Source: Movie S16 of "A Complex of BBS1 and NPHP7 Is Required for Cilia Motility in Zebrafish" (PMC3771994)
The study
The authors use morpholino injection at the 1-cell stage to knock down bbs1 and nphp7.2, zebrafish counterparts of two human ciliopathy genes, singly or together, and examine the embryos, including the cilia of the pronephric (embryonic kidney) tubule.

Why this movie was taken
It is one of the single-knockdown movies in a set comparing control, single and combined injections at the same total morpholino dose. The embryo received a low dose of bbs1 morpholino (0.2 mM) plus control morpholino (0.1 mM); the methods say p53 morpholino was co-injected with all morpholinos. The view is the middle part of the pronephric tubule in a live embryo at 55 hpf, carrying Arl13b-GFP, which labels cilia (bright in this single-channel greyscale image). BDM was used to remove interfering signal from blood flow. Single panel, confocal, taken at 30 frames per second and replayed in real time; 60 frames, no printed clock. Scale bar 10 µm. The direction of the embryo in the frame is not stated.

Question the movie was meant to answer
How do the cilia in this part of the tubule behave over time in an embryo given this low dose of bbs1 morpholino?

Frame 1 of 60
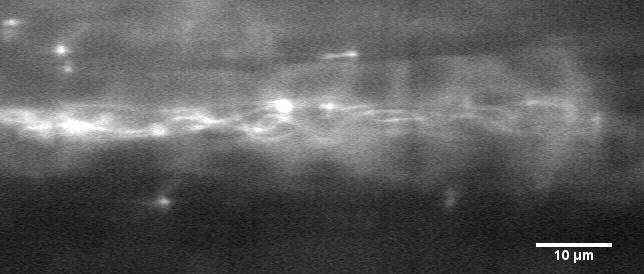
The pronephric tubule runs lengthwise through this view as an epithelial tube whose cells project cilia into a narrow shared lumen. Arl13b-GFP sits in the ciliary membrane, so the bright strands are cilia, and the dim haze flanking them is probably epithelial cell bodies with out-of-focus signal.

In wild-type larvae, single-ciliated cells and multiciliated cells in the middle tubule beat their cilia at tens of hertz, helping drive fluid toward the cloaca. Bbs1 belongs to the BBSome, a coat-like complex that carries membrane proteins into and out of cilia rather than building the axoneme. The experiment asks whether modestly reducing it leaves cilia formation and beating intact.

At this instant cilia have clearly formed. They lie largely along the tubule axis, packed into overlapping bundles in one stretch and thinning to separate fine, wavy strands in the other, and they occupy a band only a few micrometres wide, with no obvious swelling of the lumen. The intense spots among them may be clustered ciliary bases, cilia seen end-on or Arl13b-rich accumulations. The short rod and isolated dots outside the lumen are probably cilia of neighbouring tissue. One frame cannot show beating, and sampling at 30 frames per second may alias a fast beat.

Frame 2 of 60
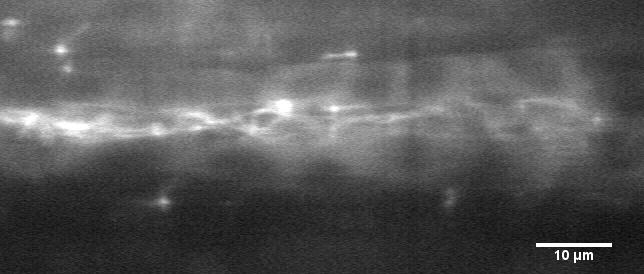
The tubule's cilia are moving, changing shape within about 33 ms, so axonemal dyneins are probably driving at least some of them after this low-dose bbs1 knockdown. In the sparser stretch, the two fine, wavy strands give way to a longer curved strand with one end hooked across the lumen, while strands beside the largest bright spot now arch around a dark gap. The rod and dots outside the tubule hold still, which rules out a shift of the whole embryo, and BDM, which suppresses myosin-driven contraction, makes heartbeat an unlikely cause.

The largest spot barely moves as strands rearrange around it. That favours something anchored, such as clustered bases or a fixed Arl13b accumulation, over a beating tip. The smaller spot, by contrast, shifts about 0.7 µm along the tubule, so it may sit on a moving cilium.

Some strands could be pushed passively by fluid or neighbouring cilia. Two frames show motion but not its rhythm, rate or coordination, nor whether it matches controls.

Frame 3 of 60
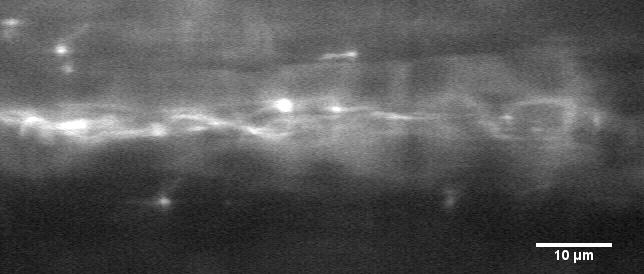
The cilia keep changing shape between successive frames, which strengthens the case for active beating along much of this tubule segment. Beside the largest bright spot, the arch has opened: its upper limb has faded, and a tapered strand now curves along the opposite side of the lumen. In the sparser stretch, the hooked strand is replaced by a nearly straight one running along the axis. Farther along, faint curved strands now outline a loop several micrometres across, so the lumen there may be wider than the narrow band of cilia first suggested.

The largest spot stays put. The smaller one keeps sliding the same way, by about 1 µm since frame 1, with a fine strand leading away from it. That fits a bend, overlap or end-on tip on a moving cilium better than an anchored base.

Bending driven by dynein probably produces these changes, but cilia leaving the focal plane could also make strands vanish. Individual cilia cannot be followed confidently across these steps, so beat rate and coordination remain unresolved.

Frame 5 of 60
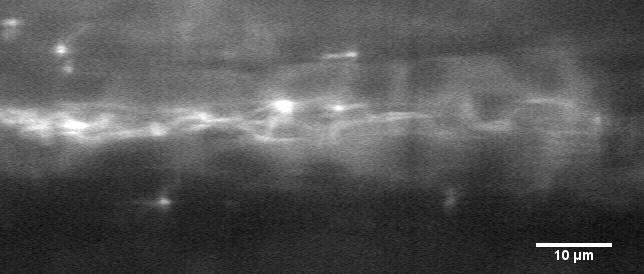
The cilia appear to be returning to shapes they held moments earlier, which favours repeated dynein-driven bending over passive drift. Beside the largest bright spot, the arch that had opened closes again into a near-ring about 33 ms later. By the current frame its limb crossing the lumen has shifted sideways and its upper limb has faded. In the sparser stretch, the straight strand gives way to two, then to a curved strand with an end hooked across the lumen, much as in frame 2. The two sites therefore may not be in step, although sampling at 30 frames per second could create or distort such an offset.

Farther along, the loop breaks up into a U-shaped strand beside a dark gap and a separate arc. It was therefore a passing arrangement of cilia, not a fixed outline of the lumen, though their sweep still suggests several micrometres of open space. The dense bundle also rearranges internally, so motion is not confined to the sparse stretch.

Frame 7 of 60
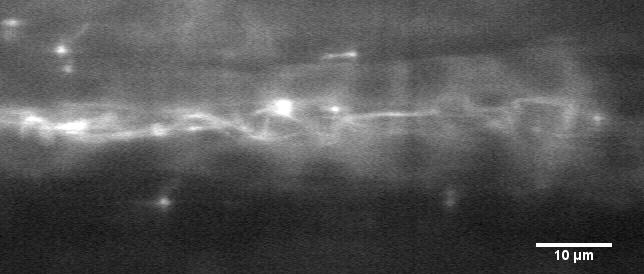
The cilia keep bending and partly return to earlier shapes, supporting rhythmic dynein-driven beating after this low-dose knockdown. In the sparser stretch, the hooked strand becomes a long wave, then a nearly straight strand roughly 12 µm long, resembling frame 3, and the dense bundle at frame 6 looks much as it did at frame 2. Shapes recurring after three or four frames suggest an apparent rhythm of 7.5-10 Hz, but 30-per-second sampling could fold a faster beat into that rate. The wave may also be two overlapping cilia, since pronephric duct cilia average about 8 µm in other embryos [PMC11643619].

The largest bright spot stays fixed while a strong limb sweeps beneath it, then gives way to several fainter strands, as expected if cilia beat around an anchored cluster. The smaller spot jumps back by over 1 µm in one frame and then moves out again while the rod outside holds still, so it is probably carried by a beating cilium. Farther along, the base of the U lifts by about 2.5 µm until it merges with the neighbouring arc, which persists and gains a side limb. This orderly lift fits a bending cilium or a few cilia moving together.

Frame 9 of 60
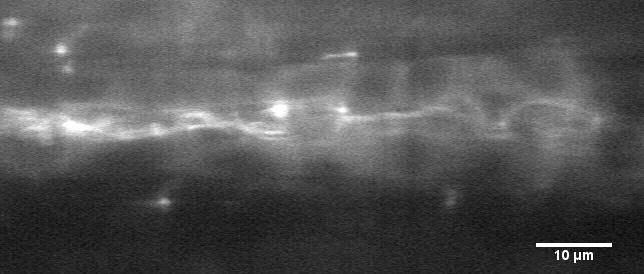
The cilia continue to bend rapidly, and the sparser stretch again comes back to a familiar shape, which adds modest support for rhythmic beating. Its straight strand first shortens into a detached segment with one end tilted, then extends as a gently wavy strand roughly 15 µm long, like the wave three frames earlier. That repeat fits an apparent 10 Hz rhythm, which may still be an aliased faster beat, and the strand may be more than one cilium.

Beneath the largest spot, a limb crossing the lumen sharpens and then vanishes within about 33 ms. The dense bundle now ends there in two parallel strands, probably ciliary tips lying along the axis, as if neighbouring cilia share an orientation. The spot itself shifts only slightly, while the smaller one moves about 1 µm away from it, in keeping with a place on a moving cilium. Farther along, the strand that had lifted to the arc drops back through a compact spot at the arc's foot into a V roughly 3 µm deeper, as the arc rounds. That restores the arrangement of frame 3 six frames later, so bending there also appears cyclic.

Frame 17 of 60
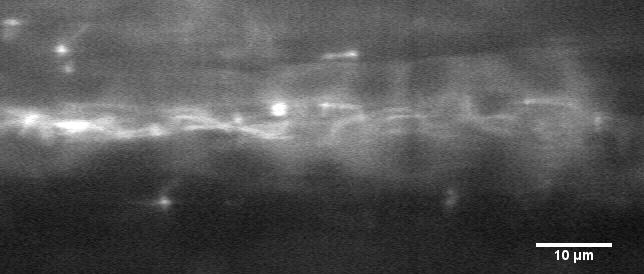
The cilia keep beating for this further quarter second, but the sparser stretch changes its pattern. Its long, gently wavy strand persists with modest bending through frame 13, then gives way to several faint strands and finally two: a short one along the axis and a second curving across the lumen. More than one cilium therefore probably lies there, with the cilia overlapping at first and then separating or crossing focus. The earlier 10 Hz estimate from this site now looks weaker, since a fast beat sampled near its own rate can also look almost still.

The smaller spot disappears with this change, and a spot reappears briefly on the crossing strand about 2 µm away, so it was probably an overlap or end-on cilium, not a fixed base. Beneath the largest spot, a limb stays joined to it from frame 10 to frame 15, then splits into separate strands. That spot jitters by up to about 1 µm while the outside rod stays still, probably tugged by beating neighbours.

Farther along, the base of the U is a short bright strand at frame 10, lifts to the arch by frame 13, dips to a V at frame 14, is bright again at frames 15 and 16, and lifts once more. With the dip at frames 3 and 4, that is three passes in the same order, about 5-6 per second as sampled.

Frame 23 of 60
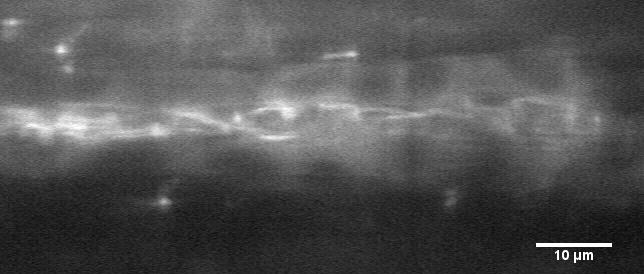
The cilia are beating rhythmically, and the sparser stretch now shows this more clearly. There, a strand curving across the lumen (frames 17, 19 and 22) alternates with a longer strand lying along the axis (frames 18, 20 and 23), as expected if axonemal dyneins swing cilia between two phases. Two cycles per five frames gives an apparent rate near 12 Hz, but a faster beat, such as 18 Hz, would sample identically. Farther along, the U keeps a slower sampled cycle: its base reaches the arch by frame 19, dips to a V at frame 20, lies along the axis at frame 21 and has lifted again by frame 23. The two sites therefore do not share one apparent rhythm.

In frames 18 to 21 three strands diverge from the end of the dense bundle, the uppermost ending at the largest spot, so several cilia probably overlap there. The spot gains and loses a strand, then dims in frame 23 into a hooked end on an arched limb, while the outside rod stays still. My reading of it as a fixed basal cluster now looks weaker; it is more probably a curled or end-on ciliary segment, or Arl13b-rich membrane on a moving cilium. Bbs1 reduction could conceivably cause such an accumulation, but this movie alone cannot show that.

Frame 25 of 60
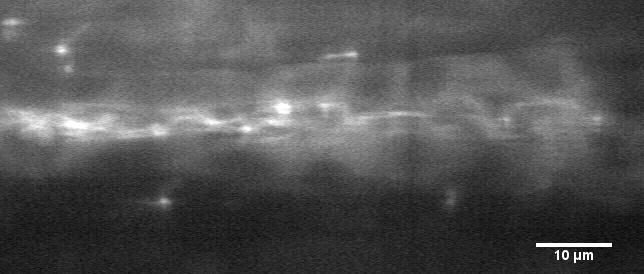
The cilia keep beating, and the largest spot shows how their geometry shapes the Arl13b signal. Its arched limb shortens as the spot brightens, then fades into a compact, intense spot by the current frame, about 67 ms after the hooked shape. Intraflagellar transport runs outward at about 0.5 µm per second in zebrafish pronephric cilia [PMC11643619], far too slow to gather that much membrane protein in this time. The brightening therefore probably comes from a cilium turning end-on, curling or overlapping others, perhaps on top of a lasting local accumulation. The spot's return to nearly the same place keeps a nearby anchor possible.

Below it, the strand along the opposite side of the lumen fades as a small arch forms and collapses into short segments.

In the sparser stretch, a strand again slants across the lumen in frame 24, two frames after the last crossing, and lies mainly along the axis in frame 25, so the alternation continues. Farther along, the strand lifted against the arch turns down at frame 24 and reaches a deep V with a compact spot at the arch's foot in frame 25. That comes five frames after the previous V, so the slower cycle there is still running.

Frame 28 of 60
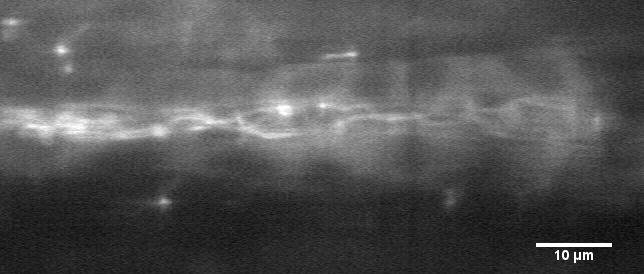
The cilium or small bundle beneath the largest spot appears to swing across the lumen, a good sign of active, dynein-driven bending. Short segments give way to a limb curving up toward the spot (frame 26). About 33 ms later its free end seems to lie roughly 2 µm away, along the opposite side of the lumen. A faint strand already lay on that side in frame 26, so one cilium fading as another sharpens could look similar. The strand then stays there and appears longer, with a smooth bend. A large step followed by a small one could mean a pause between strokes, but aliasing could produce the same sequence.

The spot stays bright and nearly fixed throughout, so it is not simply this limb's curled or end-on tip. A separate anchored structure or local Arl13b accumulation is again plausible, weakening my frame 23 reading.

In the sparser stretch, the axial strand tilts, splits into two, then reappears with a hooked end, as cilia overlap and separate. Farther along, the U is deepest at frame 26 and its base lifts by about 3 µm to meet the arch at frame 28, repeating the earlier cycle; the arch itself fades as this happens.

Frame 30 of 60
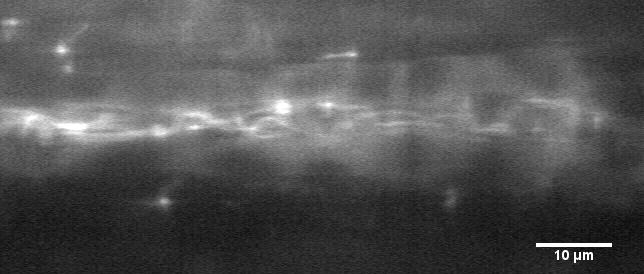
The cilia are still beating, and the largest rearrangement is now farther along the tubule, where the arch had faded. In frame 29 the arch sharpens and the strand beside it turns down to a compact bright spot at the arch's foot. About 33 ms later the base of a U, roughly 5 µm long, lies along the axis there, while the arch's upper limb brightens. The same order followed the dips at frames 9, 14, 20 and 25, so the fading in frame 28 was a passing stage of repeated, dynein-driven bending, not a loss of motility. The spot probably marks a cilium turned end-on or two cilia crossing.

Beneath the largest spot, the smooth limb holds nearly the same position through frame 29, then gives way to small overlapping arches. This again fits a hold followed by a rapid bend, though aliasing remains possible. The largest spot barely moves. A smaller neighbouring spot also persists with its fine strand, but it has shifted too often to be a convincing anchor.

In the sparser stretch, the hooked strand straightens, then resolves into at least two faint strands, supporting several overlapping cilia there.

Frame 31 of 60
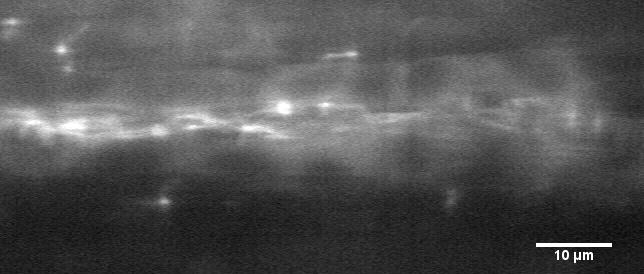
The cilia beneath the largest spot bend back within one frame. The small overlapping arches of frame 30 give way to a single tapered strand, about 6 µm long, along the opposite side of the lumen, close to where the smooth limb lay in frames 27 to 29. Leaving this shape and regaining something like it within about 67 ms fits repeated dynein-driven bending, but weakens the idea of a simple hold followed by one stroke. The same cilium may not be involved each time.

Farther along, the axial base of the U gives way to a strand close beneath the arch, with a fainter tilted one below it. This matches the lift stage seen one frame or two after each earlier dip, so the bending cycle continues. The arch's upper limb looks shorter and a diffuse patch brightens where the arch had turned down, probably because cilia there tilt partly out of focus.

In the sparser stretch, the faint strands converge into a narrow wedge, again suggesting overlapping cilia. The largest spot and the outside rod stay nearly fixed, so tissue movement does not explain these changes.

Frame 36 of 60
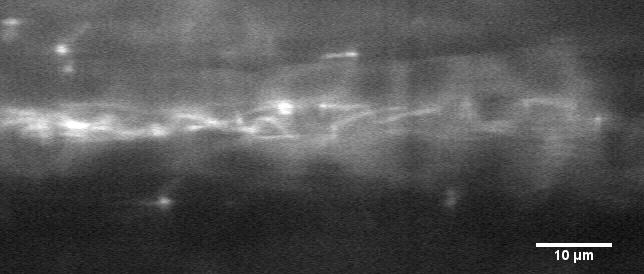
The tubule's cilia are still beating, and farther along the recurring bend now passes in steps small enough to follow. Next to the arch, a slanting cilium or pair of cilia meets a compact patch in frame 32, dips into a V by frame 33 and then into a wider U about 2 µm deeper. The base of the U flattens into a short axial strand (frame 35) and starts to lift by frame 36. Its dips reached their lowest near frames 4, 9, 14, 20, 25 and 30, and now 34-35, about 5-6 passes per second as sampled. Such ordered, repeated bending fits dynein-driven axonemal motion, though an aliased faster beat would change the rate and could even reverse the apparent order. The arch's upper limb persists throughout, so its shortening in frame 31 was not a loss of motility.

Beneath the largest spot, overlapping small arches recur in frames 33 and 36, as in frame 30, while axial strands lie there between. In the sparser stretch, a strand curves across the lumen in frames 32, 33 and 36. These matches are too few to show that the two sites share a rhythm, and the slower U argues against one tubule-wide beat. The largest spot remains nearly fixed.

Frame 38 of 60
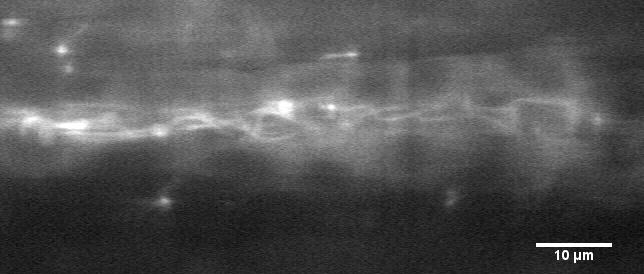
The cilia beneath the largest spot bend outward progressively, opening their small overlapping arches into a ring. Over about 67 ms, the upper limb rises by at least 0.5 µm until it meets the spot, while the lower limb stays along the opposite side of the lumen and fades. This fits dynein-driven bending of one or more cilia close to an anchored structure, although the ring is probably formed by more than one cilium and its steps could be aliased.

Farther along, the strand at the base of the U keeps lifting, by nearly 3 µm since frame 36, until it joins the arch, whose two side limbs become clearer. The bend thus completes its return, as expected within a beat cycle.

In the sparser stretch, the strand crossing the lumen disappears and faint axial strands converge, then separate. The smaller spot brightens and shifts about 1 µm, again favouring a moving ciliary segment seen end-on or overlapping another over a fixed base.

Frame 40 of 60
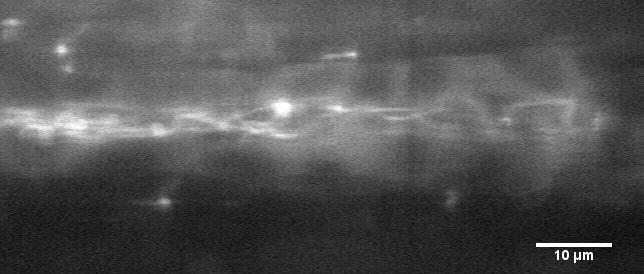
The cilia beside the largest spot complete another rapid bend, and the spot itself now looks like a persistent bright core that moving cilia join and leave. The ring becomes a strong hook as a limb runs from the spot down to the lower strand (frame 39). About 33 ms later the hook is gone, the spot is compact again, and a tapered strand lies along the opposite side of the lumen. A tapered strand also followed arches at frame 31, so the shape recurs, but a nine-frame gap cannot set a beat rate.

In the sparser stretch, wavy, converging strands straighten into one about 12 µm long with a shorter one beside it. The smaller spot slides on in the same direction, about 2 µm in all since frame 36, and stretches along the longer strand, so it is probably part of that cilium or overlaps it.

Farther along, the strand under the arch dips again to a V with a compact spot at the arch's foot, six frames after the dip at frame 34, continuing the bending cycle there.

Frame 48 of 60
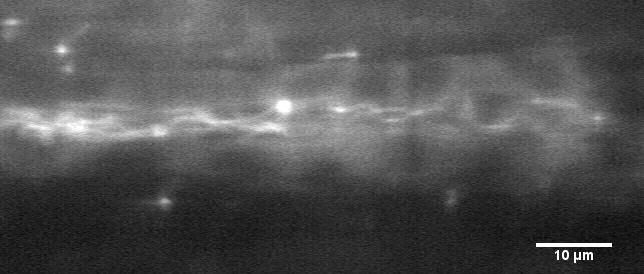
The cilia beneath the largest spot repeat their previous sequence in much the same order, good evidence that dynein-driven bending here is cyclic. The tapered strand gives way to small arches by frame 43, then to a limb joining the spot to a lower strand (frames 44 and 45), to paired curves (frame 46), and by frames 47 and 48 to a blunt strand along the opposite side of the lumen. Arches return seven frames after frame 36, so one pass takes about seven frames, an apparent rate near 4 Hz or an aliased faster beat.

Farther along, a slanting strand dips to a compact spot in frames 40 and 45, and each dip is followed by a U-shaped bend or short axial strand. This five-frame return fits the faster sampled cycle already seen there and supports different local beat timing.

In the sparser stretch, a strand curves across the lumen in frames 41, 43 and 44. The smaller spot snaps back about 1.2 µm at frame 41, slides out by about the same distance by frame 44, snaps back again at frame 46 and slides out once more. This five-frame sawtooth, with the outside rod still, suggests that the spot is carried by a beating cilium.

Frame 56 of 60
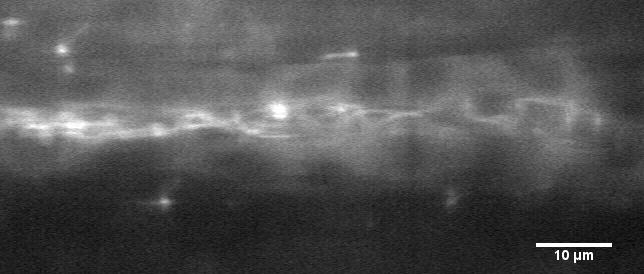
The cilia repeat their bending order at two sites, reinforcing the case for sustained, dynein-driven beating. Beneath the largest spot, a straight strand bows into paired curves (frame 51), a limb joins the spot to a lower strand (frames 52 and 53), and after small arches at frame 54 a tapered strand returns by frame 55. The joined shape is back eight frames after frame 44, close to the seven-frame spacing before it, so about 4 passes per second as sampled. The order of the intermediate shapes varies, as expected if several cilia overlap or the beat is aliased.

Farther along, a slanting strand meets a compact patch (frames 51 and 52), deepens into a V, flattens and is lifting back toward the arch by frame 56. That is the order of every earlier pass, though the flattened strand now recurs after seven frames instead of five or six.

Between the two spots, faint cilia sweep roughly 4 µm across the lumen in frames 49 to 52, suggesting open space there. The smaller spot snaps back about 1 µm at frame 50 and slides out again, then dims to a smear by frame 55, favouring a tilting or overlapping cilium over a fixed base.

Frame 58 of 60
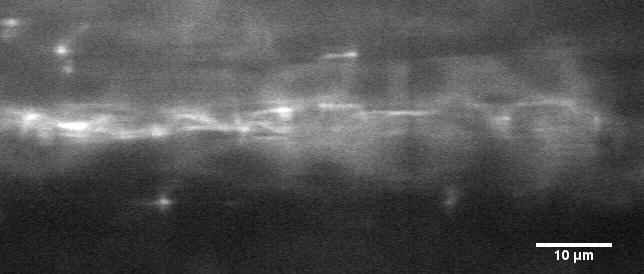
The cilia keep beating, and those beside the largest spot again spread into a fan, as in frames 18 to 21, suggesting a tuft from one multiciliated cell or several overlapping single cilia. In frame 56 the spot is compact, with one fine strand along the opposite side of the lumen. By frame 58 at least three strands diverge from the end of the dense bundle, and the spot has narrowed into the bright end of the uppermost, about 5 µm from where they converge. It hardly moves, so this weakens my persistent-core reading: much of its brightness probably comes from a ciliary segment tilting or overlapping, though a fixed structure could still lie behind it.

In the sparser stretch, a strand curves across the lumen for one frame, then two nearly straight axial strands replace it, one about 10 µm long. The smaller spot has merged into the end of the other, again arguing against a fixed base.

Farther along, the base of the U reaches the arch at frame 57 and a compact patch returns at the arch's foot at frame 58, seven frames after frame 51, supporting continued cyclic bending there.

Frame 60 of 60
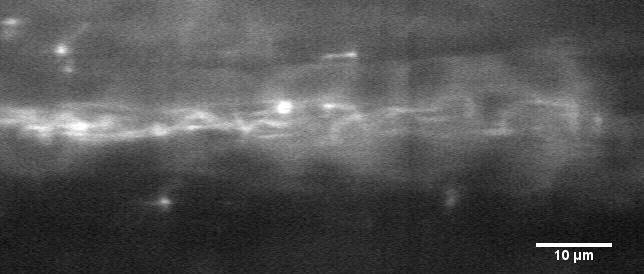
The cilia are still beating as the recording ends, and those farther along run through the same bending order yet again. The slanting strand meeting a compact patch at the arch's foot (frame 58) deepens into a V around a dark gap. By frame 60 it is a U about 3 µm deep with a short axial strand at its base. This is about the eleventh dip since frame 3, one every five or six frames, or roughly 5.4 per second as sampled. Repeated order fits cyclic, dynein-driven bending, although aliasing still hides the true rate.

The dense bundle has kept its own regular repeat of about four frames throughout, an apparent 7.4 Hz, so motility is rhythmic there as well.

The largest spot rounds up and brightens sharply within 67 ms at nearly the same place, while strands still fan out beside it. This fits a cilium turning end-on near a fixed point, so frame 58 was not strong evidence against an anchored structure there. In the sparser stretch, axial strands give way to one curving across the lumen.

Over these two seconds, motility shows no obvious decline, so low-dose bbs1 knockdown has not abolished cilia or their movement here. Subtler defects in rate, coordination or flow would need more embryos and faster imaging.

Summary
Pronephric tubule cells project cilia into a narrow lumen, where dynein-driven bending can push fluid along the tubule. Arl13b-GFP marks the ciliary membrane, so shape changes report ciliary motion. Over about 2 s the cilia bent throughout, while an Arl13b-positive rod outside the tubule stayed still, arguing against tissue movement.

Farther along the tubule, one bend repeated about eleven times: a slanting cilium or pair of cilia dipped to a compact spot, formed a V and then a U with a flat base, and lifted 2-3 µm back to a neighbouring arch. It recurred every five or six frames, about 5.4 times per second as sampled. The dense bundle, though not resolvable into single cilia, repeated every four frames (apparent 7.4 Hz) from start to end. In the sparser stretch, cilia alternated between lying along the axis and curving across the lumen, most regularly at 0.53-0.80 s (near 12 Hz). Beside the largest bright spot, arches, a limb joining the spot and a tapered strand succeeded one another less regularly, with the joined shape at 1.43-1.47 and 1.70-1.73 s. Motion showed no obvious decline.

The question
With this low bbs1 morpholino dose, cilia are present and keep moving repetitively from start to end, in dense and sparse regions. The clearest evidence is the eleven-fold bend and the steady rhythm of the dense bundle.

Companion movies give a scale, one embryo each. Signal fluctuated well above noise in about 64% of the brightest ciliary area here, against 68% in the middle tubule of a control-morpholino embryo and 13% in that of a 0.5 mM bbs1 morphant, whose cilia lay almost still. An anterior tubule after combined knockdown gave 37%, though the region differs. By this rough measure, motility here is close to control.

The answer is still partial. Thirty frames per second cannot establish the true rate: apparent repeats of roughly 4-12 Hz may be aliased faster beats, and aliasing could even reverse the apparent order of a bend. Overlap hides waveform and coordination. Without a knockdown measurement, flow data or more embryos, normal function and any gene interaction remain unjudged.

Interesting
First, neighbouring sites repeat at different apparent intervals: about 7.4 Hz in the dense bundle, 5.4 Hz at the U, and 7.8 Hz at the far end beyond the arch. Cilia here therefore do not follow one sampled tubule-wide rhythm. Confidence is good for the difference, low for true rates because of aliasing. Imaging at several hundred frames per second, with sparse labelling and controls, would test it.

Second, the two bright spots behave differently. The largest stays within about 1 µm while changing shape and brightness. It could be a cilium repeatedly turning end-on near its anchor, clustered bases or an Arl13b-rich accumulation; the last could relate to BBSome-dependent membrane traffic. I am confident it persists but unsure what it is. The smaller one slides 1-2 µm and snaps back about every five frames for part of the movie (frames 36-50), so it is probably carried by a beating cilium. Fast volumetric imaging with a basal-body marker, photobleaching and counts in controls and bbs1 mutants would help.

Third, at least three strands fan from the end of the dense bundle, at 0.57-0.67 s and again from 1.87 s, possibly a multiciliated tuft or several single cilia. Confidence is moderate for several cilia, low for one cell. Membrane and basal-body labels would show how many cells contribute.

